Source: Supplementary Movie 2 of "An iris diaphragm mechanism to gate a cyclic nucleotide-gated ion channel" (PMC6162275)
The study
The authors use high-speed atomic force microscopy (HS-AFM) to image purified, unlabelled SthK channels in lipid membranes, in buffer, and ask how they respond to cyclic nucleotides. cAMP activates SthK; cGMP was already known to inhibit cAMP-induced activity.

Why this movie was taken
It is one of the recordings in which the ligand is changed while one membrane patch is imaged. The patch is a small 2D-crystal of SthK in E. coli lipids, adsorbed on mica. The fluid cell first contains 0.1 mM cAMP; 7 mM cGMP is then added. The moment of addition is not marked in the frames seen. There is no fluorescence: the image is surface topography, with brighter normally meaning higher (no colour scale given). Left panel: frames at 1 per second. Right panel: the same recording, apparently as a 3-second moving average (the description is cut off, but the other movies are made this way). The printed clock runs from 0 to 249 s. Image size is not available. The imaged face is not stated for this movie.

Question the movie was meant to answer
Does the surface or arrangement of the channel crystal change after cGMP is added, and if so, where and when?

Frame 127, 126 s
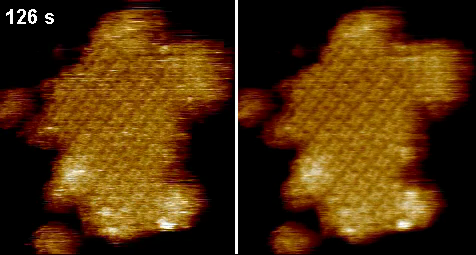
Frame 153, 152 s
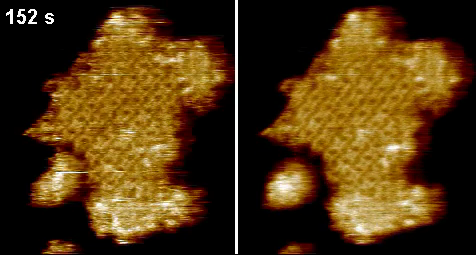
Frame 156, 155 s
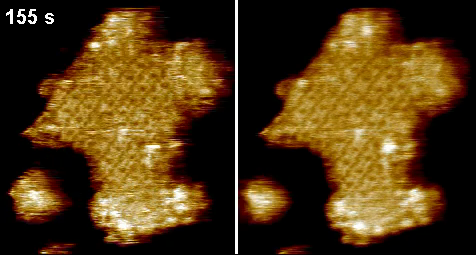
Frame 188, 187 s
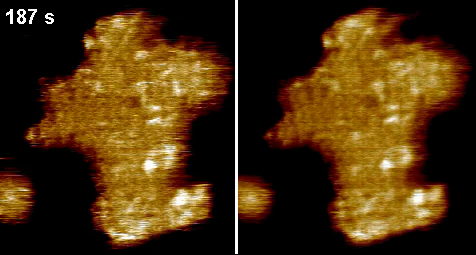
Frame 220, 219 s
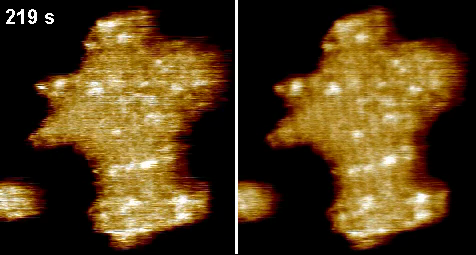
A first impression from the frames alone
Loss of the cAMP-type channel surface travels through the sheet region by region. Seen: the repeat goes first from the bottom strip (about 132-138 s), then beside the right-margin tall spots (about 156 s), the lower crystal (about 162 s), the upper right and left centre (168-174 s), and the upper left at 180-186 s. Crisp pits coexist with blank regions, so a globally blunt tip cannot explain the order. Known: cGMP binds the same domains as cAMP and activates poorly, and the authors read the change as activated to resting. Inference: once cGMP has mixed, ligand concentration should be nearly uniform across so small a patch, so a delay of tens of seconds between regions suggests coupling between neighbouring channels, local strain, or different local attachment. Slow solution exchange alone would not predict it.

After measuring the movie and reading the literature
Channel sheet changes shape patch by patch
After a blocking ligand is added, a sheet of packed ion channels loses its activated surface pattern one region after another over roughly a minute; the source paper already reports such spreading and attributes it to contacts between neighbouring channels.

SthK channels in this crystal start in the cAMP-type packing and lose it after cGMP. The first reader said the loss goes region by region, and in this one patch it does: 61 of 65 sites end without the old pattern, switching mostly between 130 and 182 s. The bottom strip goes first (124-132 s), then the right-centre margin (140-148 s), the lower crystal (152-164 s), upper right and left centre (to about 168 s) and upper left last (to about 188 s). Intact and lost regions share the same frames, and there is no splice in this interval, so tip wear or a 1 s raster cannot produce the order.

What does not come out cleanly matters. Neighbouring sites switch closer together than shuffled ones (20 sites at nearly independent spacing, p=0.009). But once a smooth gradient is removed this fails at the widest spacing. The edge-first trend is weak: 4 of the 15 earliest sites are within 12 px of the edge, against 1 of the 15 latest, and the correlation is not significant at wide spacing. Brightness predicts timing better. An amplitude-based readout failed altogether.

Movie 1 shows clustered loss too (34 of 43 sites), but my per-site test does not find edge-first order there (rho 0.10), although the authors' outlines show it. Many of its sites step right after the cGMP card, where imaging also changed. Movie 3 looks regional by eye, but could not be measured: the readout failed on its final cAMP section.

The end state has weak 11 px order in the central crystal, the ratio expected from the paper's 11.6 and 8.1 nm cells. So it is at least partly a new packing; the lower crystal shows no clear new lattice.

Seen: staggered, clustered loss. Untested: why. Coupling between neighbours, the authors' account, is my first choice at about 70%; local strain, height or mica attachment alone is the main rival at about 24%.

None of this is new. The paper says the change starts at the border and spreads, calls it domino-like and explains it by fewer neighbours. A referee made the uniform-ligand argument and the authors agreed. Broken-off switched parts in this movie are reported as well. MloK1 channels, by contrast, rise without affecting neighbouring tetramers. What remains is a timetable for Movie 2 and a hint that its front is irregular.

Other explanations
1. Local mica adhesion, membrane bending or strain sets local switching times without contact propagation: about 24% as the sole cause. For: brighter sites switch earlier (rho -0.44 to -0.69), a smooth gradient explains the 28 px clustering, edge distance predicts poorly. Against: the paper's outlines show a shrinking central area; resting channels are taller, so brightness may be an early effect of switching.
2. Ligand arrival gradient: about 2%. Referee 2 says concentration must be uniform over the patch and the authors agree. Slow mixing could set the common delay, not the order.
3. Tip, contrast or raster artefact: about 3%. For: contrast falls near 115 s and broke the amplitude readout; in Movie 1 many sites step at the first frames after the cGMP card (246 s), where imaging also changed. Against in Movie 2: no splice during 133-187 s, good and lost lattice coexist, and a 1 s scan cannot give lags of tens of seconds.
4. Damage only: about 1%. Against: weak new 11 px order and recovery on cAMP in Fig. 4. Spots and lost fragments are real local damage.

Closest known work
PMC6162275 (source; opened): nearest; same phenomenon and explanation. Left over: only a regional timetable for Movie 2 and the finding that edge distance predicts it weakly.
PMC5034309 (opened by passages): related channel MloK1 in 2D crystals; height rises on ligand loss while neighbouring tetramers are not affected, the opposite behaviour.
PMC7979858 (opened by passages): ligand-triggered cooperative lattice transitions; 3D RNA crystal, not a membrane channel.
PMC9884259 (abstract only): domino-like transition of a pore-forming protein by HS-AFM.
PMC4337605 (abstract only): conformational change propagated along actin after cofilin binding.

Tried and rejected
Fourier amplitude in 18 px windows: 13 of 52 sites passed, many at the 115 s contrast drop; its neighbour test was not significant (p=0.06; 0.11 after a plane). Amplitude maps of the 11 and 15.6 px peaks were swamped by bright spots; only the 7.8 px pair was clean.
Edge-to-centre front in Movie 1: a few hand-picked regions suggested it, but the per-site test did not (34 sites, rho 0.10; 16 px: 22 sites, rho 0.09). Some hand-picked edge regions there never fell to control level (about 0.5 to the end), probably patch-outline correlation.
A still-activated fragment breaking off, against the paper: at one site on the lower-left fragment correlation fell from 0.75 to 0.32 between 100 and 148 s while the adjoining crystal stayed at 0.81-0.85 to 152 s, which fits the paper.
Movie 3: registration 0.64-0.90 before cGMP, 0.42 at first frames after it, about 0.2 by frame 98, and below 0.1 in the last cAMP section, where the pattern is visible. The measure fails its own positive control there, so no result is claimed.

